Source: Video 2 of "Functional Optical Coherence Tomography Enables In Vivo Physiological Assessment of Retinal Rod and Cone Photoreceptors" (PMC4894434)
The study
The authors build a fast, high-resolution optical coherence tomography (OCT) system and use it in living, anaesthetised adult northern leopard frogs (Rana pipiens) to record intrinsic optical signals (IOSs), the changes in near-infrared reflectance of the retina after visible light stimulation. No dye or label is used.

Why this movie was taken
It is one of two recordings with a 10 ms green (532 nm) flash from the same retinal area, made to check repeatability and to compare with an unstimulated control. Single panel: a map of reflectance change in an OCT B-scan, a cross-section with depth running vertically. There is no printed colour key; probably green is little change, yellow to red an increase and cyan to blue a decrease. Raw images were taken at 100 Hz; the matching figure averages 10 frames (100 ms) per image, probably also here. The times of the 6 frames, and which precede the flash, are not stated. The field is about 200 µm wide by 360 µm deep.

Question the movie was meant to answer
Does retinal reflectance change around a brief flash, and if so where, when and in which direction?

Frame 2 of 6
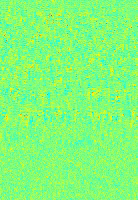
This is the retina of a living frog, seen in cross-section through its own near-infrared scattering. Rods and cones hold visual pigment in stacked outer-segment membranes next to the pigment epithelium. From other work, a photon activates the pigment, then transducin and phosphodiesterase. Cyclic GMP falls, cation channels close, the cell hyperpolarizes and releases less glutamate, and bipolar and ganglion cells pass the signal on. The 532 nm flash should strongly excite the rhodopsin rods, while the near-infrared probe barely does. The experiment asks whether this activity, through disc shape, protein movement or water shifts, alters scattering, and in which layer.

Here the retina shows no organized response. Small increases and decreases lie intermingled, and no layer shifts clearly in one direction. They are stronger across the retinal layers and in two patchy bands, probably in the outer retina, since structural images from the same study show the vitreal side uppermost; the deepest tissue is quiet, probably because little light returns from it. Many of the same points, above all in those bands, already stood out in the preceding frame and are now slightly stronger. So the pattern is not pure noise but a small, slowly changing difference from the reference image, as slight tissue motion would give where structures scatter most. The retina is therefore probably at its resting baseline, although without timing an early or weak response cannot be excluded.

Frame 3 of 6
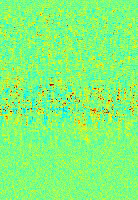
The photoreceptors have now probably begun responding to the flash. Strong reflectance changes have appeared across the outer retina, in a zone roughly 80 µm deep that fills and slightly exceeds the space between the two patchy bands seen at rest. Those bands may be the inner/outer segment junction and the outer segment tips against the pigment epithelium, which would place much of the signal in the outer segments, where phototransduction begins.

Increases and decreases sit side by side, but increases are more common and supply most of the strongest points, and a row of decreases lies along the deeper band. A mixed pattern would arise if outer segments shifted, shrank or swelled slightly, altering interference between their scatterers differently from spot to spot. Disc spacing, transducin activation or water movement could drive this; the map cannot separate them. In rat and human rods, outer segments contract within milliseconds of rhodopsin activation [PMC12775420]. Weaker increases also appear just beyond the deeper band, perhaps in the pigment epithelium.

The inner retina keeps its weak, mixed pattern, only slightly stronger, and most of its brightest points were already present. This argues against a large jump of the whole tissue, but does not show that bipolar and ganglion cells are silent, since their optical signals may be smaller or later.

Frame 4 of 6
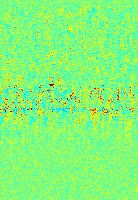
The photoreceptors are holding their changed optical state rather than recovering. About nine in ten of the strong spots in the outer retina keep the same sign, including the strongest increase at the zone's inner edge, which is slightly larger, and a cluster of increases at the deeper band. The row of decreases along that band persists and is a little thicker in places. The zone does not spread, though its most extreme points become somewhat more numerous. The weaker increases beyond the deeper band start to thin out.

The inner retina also keeps part of its pattern: nearly two thirds of its stronger points hold their sign, well above chance, while the deepest tissue shows no such memory. Persistence alone therefore does not mark a light response. What sets the outer retina apart is the sudden, large amplitude and the closer match from frame to frame, which favour a lasting change there, probably in outer-segment spacing, length or refractive index. In other work, brighter flashes keep frog rods in saturation longer and delay recovery [PMC8707487], so sustained transduction or slower protein and water movements could maintain it. A small lasting shift of the strongly scattering outer retina could also fix such a pattern; an unstimulated control is needed to judge that.

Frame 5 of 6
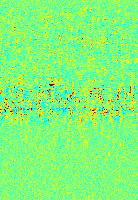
The photoreceptors are still holding the altered optical state, with no sign of recovery in their own layer. Spot by spot, the outer retina largely repeats its previous pattern: the strong increase at the zone's inner edge, the oblique chain of changes deeper in, and the row of decreases along the deeper band all keep their places. A few vertical streaks of increase strengthen slightly, perhaps along single outer segments. The change therefore appeared abruptly between the second and third frames; since then its pattern and mixed sign have held, while its extreme points have slowly grown in number.

A step followed by slow strengthening fits a structural or refractive change in the outer segments that outlasts the flash, though a small tissue shift that never reversed would look similar. Beyond the deeper band, by contrast, the weaker increases that came with onset have faded, leaving no net change there; they may have been a brief pigment-epithelium signal, a passing shadow of changes above, or motion.

The inner retina is still weak and mixed. About two thirds of its stronger points repeat, a slow drift of pattern like that seen at rest, so no postsynaptic signal can be picked out.

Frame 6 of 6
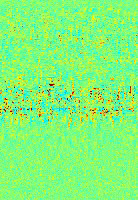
The photoreceptors end the recording still in their altered optical state, so no recovery is captured. The strong increase at the inner edge of the outer retina, the oblique chain and the paired clusters nearly all keep their places and signs; this is the closest match between any two frames of the response. The most extreme points, mostly increases, are again more numerous, so the optical change is still building slightly rather than fading. The row of decreases along the deeper band is little altered. Short streaks of increase just beyond it are marginally stronger than in the previous frame, but do not restore the net increase seen there at onset, so they carry little weight.

The inner retina also repeats more closely than before, with over three quarters of its stronger points keeping their sign, although at far lower amplitude. Similar carry-over was present at rest, so slow tissue drift explains it at least as well as weak responses of inner neurons, and some motion must be allowed for in the outer retina too. A sustained outer-segment change remains the likeliest reading, with increases outnumbering decreases but both present, pending an unstimulated control.

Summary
In the frog retina, rods and cones absorb light in stacked outer-segment membranes. From other work, photoactivated pigment lowers cyclic GMP through transducin and phosphodiesterase, channels close, and the cell signals by releasing less glutamate. These events can also slightly alter outer-segment structure, protein distribution or water content, and so near-infrared scattering.

In frame 2 the retina showed only a weak, mixed pattern, largely carried over from frame 1, probably its resting state. By frame 3 strong increases and decreases had appeared across the outer retina, roughly 140 to 220 µm below the top of the field, probably centred on the outer segments. In frames 4 to 6 about nine in ten strong spots or more kept their sign and the extreme points slowly multiplied, so the photoreceptors probably held an altered optical state without visible recovery. Weaker increases just beyond the deeper band faded by frame 5. The inner retina stayed weak, with a pattern that drifted slowly throughout. Frame times are not given; if each image averages 100 ms, onset was quick on the scale of frames, but latency cannot be stated.

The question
Partly answered. Reflectance changes markedly between frames 2 and 3, and frames 3 to 6 show the change concentrated in the outer retina, most likely the photoreceptors; structural images from the same study show the vitreal side uppermost. Direction is mixed from spot to spot, but increases outnumber decreases and supply most of the extreme points. The change persists to the end, so its duration is unknown; a companion recording of the same flash, up to 7 s long, also keeps it to the last frame. The repeat recording shows the same step between frames 2 and 3, in a similar layer and with the same bias toward increases. That makes a chance tissue shift less likely, but flash timing is unmarked and an unstimulated control is still needed to prove the cause.

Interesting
First, the mosaic of opposite signs is stable within the recording, and many spots are narrower than a typical frog rod, about 6 µm across. Several scatterers within one outer segment may change differently, or the spots may simply be speckle grains. The mosaic did not match the repeat recording spot by spot, so it may depend on the exact section and starting interference. I am confident of the stability, less of the cause. Phase-sensitive OCT of outer-segment length, with and without transducin block, would test it.

Second, weak increases beyond the deeper band appear with onset in frame 3 and are gone by frame 5, while decreases along the band persist. Outer-segment tips may move relative to pigment epithelium, or water may shift between them; in rats, outer segments, subretinal space and pigment epithelium deform on different time courses after a flash [PMC11186825]. Confidence is low. Longer recordings aligned to the pigment epithelium, at graded flash strengths, would help.

Third, inner-retinal points repeat between all neighbouring frames, before the outer step as well as after it, most closely in frames 5 and 6. Slow tissue drift is the simplest reading, with weak responses of inner neurons possible on top. Confidence is low. Repeated flashes with a simultaneous electroretinogram, before and after blocking photoreceptor synapses, would separate these.

